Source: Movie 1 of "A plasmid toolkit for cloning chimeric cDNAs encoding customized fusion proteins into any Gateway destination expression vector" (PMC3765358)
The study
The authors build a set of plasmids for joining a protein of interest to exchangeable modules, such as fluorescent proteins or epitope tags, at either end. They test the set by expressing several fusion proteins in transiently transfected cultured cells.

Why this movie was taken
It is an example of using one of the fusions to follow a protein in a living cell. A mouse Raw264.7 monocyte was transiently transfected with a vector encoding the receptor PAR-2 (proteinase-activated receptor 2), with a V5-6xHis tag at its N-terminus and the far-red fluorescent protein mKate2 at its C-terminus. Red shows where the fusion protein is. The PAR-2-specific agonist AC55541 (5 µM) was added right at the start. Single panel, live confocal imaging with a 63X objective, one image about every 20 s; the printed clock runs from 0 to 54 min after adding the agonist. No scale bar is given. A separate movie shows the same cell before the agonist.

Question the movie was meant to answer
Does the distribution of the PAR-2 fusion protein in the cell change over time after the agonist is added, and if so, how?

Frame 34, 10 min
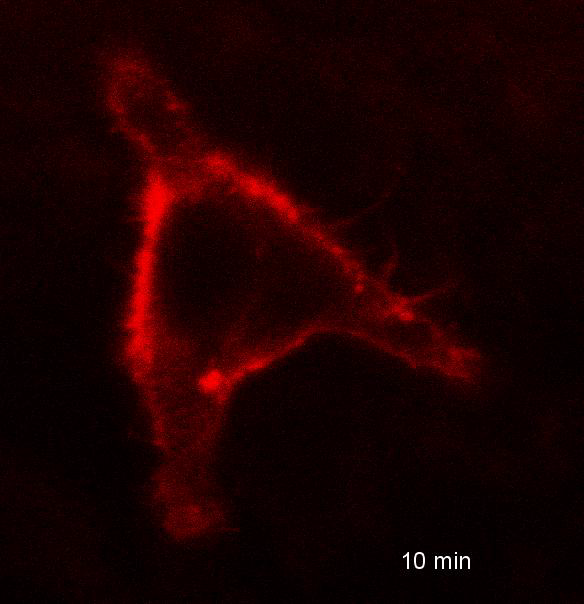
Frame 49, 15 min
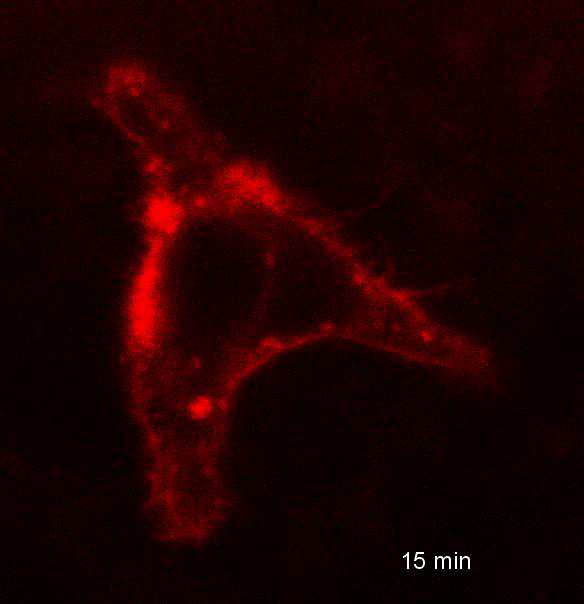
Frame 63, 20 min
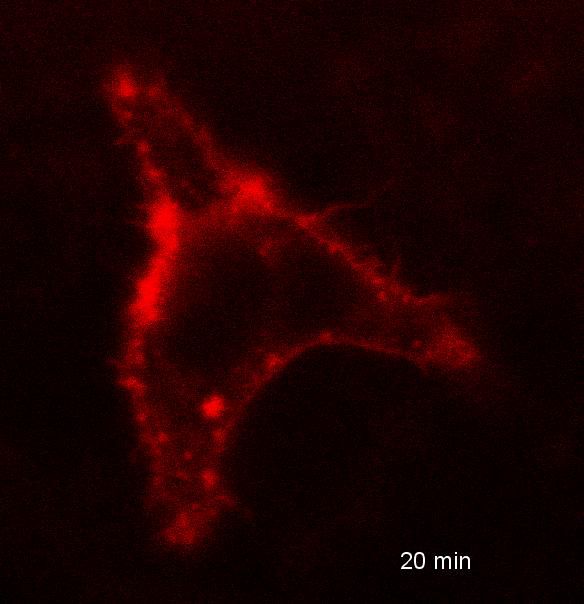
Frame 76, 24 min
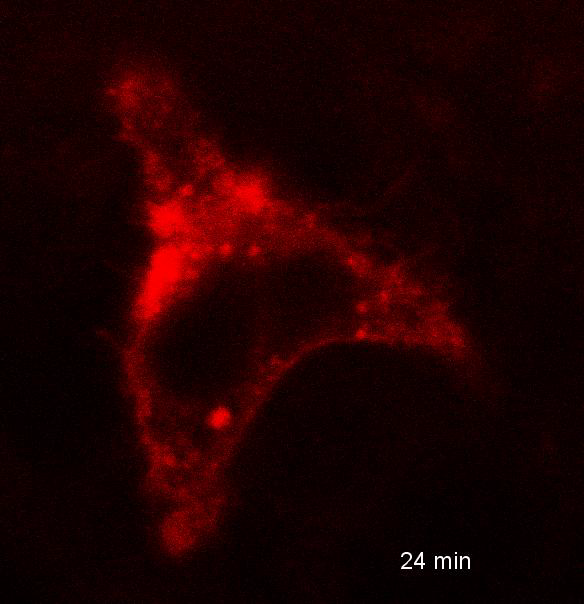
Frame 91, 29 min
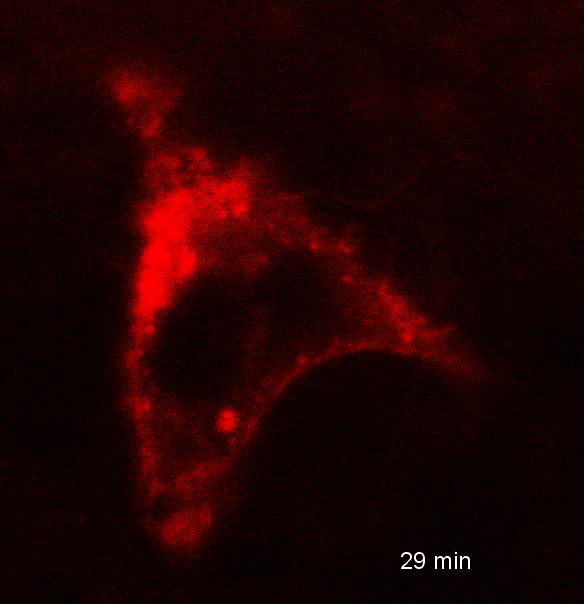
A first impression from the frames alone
Surface PAR-2 gathers into a one-sided, cap-like pool instead of internalizing evenly. Frames: an almost continuous receptor outline breaks into shrinking bright stretches. By 13-20 min there are two or three separate clumps (upper corner, base of the upper process, opposite band), and by 27-29 min they are one dense mass that still reaches the cell edge. The concave and straight faces dim over the same period. Known: GPCR uptake is usually seen as scattered puncta, whereas capping by a contracting cortex is classically seen with cross-linked surface proteins on leukocytes. Inference: a small-molecule agonist cannot cross-link receptors, so a cap here would point to cortical flow or polarization of the macrophage, perhaps set off by PAR-2 signalling, carrying receptor to one side. A Golgi or endosome cluster pressed against that edge, or folded membrane in a thicker region, could contribute.

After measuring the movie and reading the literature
Activated receptor slides sideways, then piles inward
In the one macrophage filmed, after a drug switched on the receptor PAR-2, bright stretches of receptor moved along the cell edge towards one corner for about 20 minutes, and then that corner thickened inwards into a dense mass while separate vesicles also appeared.

Untested first: no membrane dye, surface label, z-stack, vehicle record or second cell exists, so cause, surface location and receptor specificity cannot be settled. Everything here is 1 of 1 treated cell.

Before agonist, PAR-2-mKate2 outlines this macrophage as a continuous rim. After AC55541 bright stretches move along the edge. On the left edge the lower end moves up about 1.4 and the upper end down about 0.9 px per frame until about frame 66, and the narrowing holds at four thresholds. On the upper-right face a bright stretch moves towards the same corner. In the 11 min before agonist no velocity differed from zero, and the left-edge distribution broadened.

Between about 22 and 27 min the behaviour changes: the left band widens from 28 to 64 px, the space between clumps fills, puncta line its nuclear side, and interior puncta rise from 3-6 to 13-21. The first reader is right that receptor gathers on one side in a mass reaching the edge. "Instead of internalizing" is wrong: vesicles form too, and the late mass probably contains internal membrane.

Several measurements weaken a pure transport reading. Only about a third of the signal lost from the ends of the left strip reappears in its middle. The lower-left outline moves along with the brightness, so the membrane or cell shape itself may be moving. In the first 33 frames, comparable with the control, only the upper end and upper-right face move (all). Optical flow shows part of the upper-left motion is the process base shifting and gives no upward flow in the lower left. In-focus total rises by a quarter as the mass thickens. I therefore put edge-wise gathering followed by inward piling at about 45%, and change of shape or wall height at 35%.

The paper reports "agonist-induced clustering and internalization" and Figure 4C displays the mass; a word search found nothing on lateral movement, capping or polarity. Supplements hold cloning material. By eye, the panel labelled 40' matches movie clock 26 min.

The nearest paper opened shows uniform chemotactic peptide capping flotillins and PSGL-1 in neutrophils without a cross-linker; gp120 gathers CXCR4 or CCR5 at one pole. PAR2 papers opened describe uptake, with no cap in the passages read. What is left as new is one time course for PAR-2 itself. The deciding test is extracellular anti-V5 with a membrane dye, with agonist and with vehicle.

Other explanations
1. Change of cell shape, bulk membrane or wall height (35%). Brightness in one plane depends on how upright the wall is. For: outline bumps in the lower left move with the brightness, signal is poorly conserved, processes widen, in-focus total rises 25%, nucleus displaced. Against: upper-left brightness moves faster than outline; separate bright features travel along the upper-right face. Untested: membrane dye.
2. Internal pool (Golgi or recycling endosomes) pressed against the edge: about 10% for the whole event, about 55% as the main component of the mass after frame 70 (a separate question). For: mass up to about 60 px deep with puncta on its nuclear side; PAR-2 in HeLa is mostly perinuclear. Against: clumps are thin edge bands before interior signal appears. Untested: organelle markers, surface anti-V5.
3. Uneven internalization alone, the ends losing receptor faster (7%). For: two thirds of the end loss is not recovered in the middle; vesicles form. Against: features move, and the middle brightens.
4. Bleaching, saturation, drift or spliced frames (3%). Against: opposite directions at the two ends, no splice.
Cutting across all of these: movement unrelated to agonist, about 30%. The control is 11 min and earlier in time; lower-end motion begins after a comparable span.

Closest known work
NEAREST: PMC2671458 (opened, passages): uniform chemotactic peptide makes flotillin caps in over 90% of human neutrophils and PSGL-1 follows; needs actin dynamics, not Rho-kinase. Same: soluble GPCR agonist without cross-linking antibody caps leukocyte membrane proteins. Differs: the capped protein is not the activated receptor; fixed cells. It removes the first reader's argument that a small agonist makes a cap surprising.
PMC3626799 (opened, passages): gp120 gathers CD4 with CXCR4/CCR5 at one pole in 30-45% of lymphocytes, dependent on cortical actin. Same: GPCRs in a pole cap. Differs: viral ligand that also engages CD4; endpoint.
PMC3131241 (opened, passages): SDF-1 caps flotillins in T cells.
PMC9506296 (opened, passages): PAR2-EGFP in live HT-29, agonists raise GFP puncta; no cap in passages read.
PMC3226677 (opened, passages): tagged PAR2 in CHO, internalization and arrestin recruitment; no cap in passages read.
Titles and openings only: PMC5732150, PMC3619129.
LEFT AS NEW: a time course, in one macrophage, of PAR-2 itself gathering at one corner after its own agonist. Ten searches of titles and abstracts found no such report; full texts and paywalled papers were not covered.

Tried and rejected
First segmentation included halo; its rim and depth fractions are not used. Share by angle is dominated by the processes. Whole-cell puncta maxima (57-87) did not change because rim texture is counted; interior counts did. The internuclear stripe wandered and failed at frame 16, so is not a landmark. Optical flow follows whole-body motion: it shows the upper-left shift is partly body motion and gives no upward flow in the lower left (+0.07 in frames 14-50), disagreeing with the kymograph there. Cross-correlation agrees in sign at the top (190-230) and bottom (330-370) of the edge but is smaller (about +0.5 and -0.7) and noisy elsewhere, in the control and later. My first report's claim of near-constant strip total is withdrawn: with y=150-200 included only about a third of the loss reappears. Control frames near 16 have a bright background; leaving out the first 18 did not change the upper-right result.

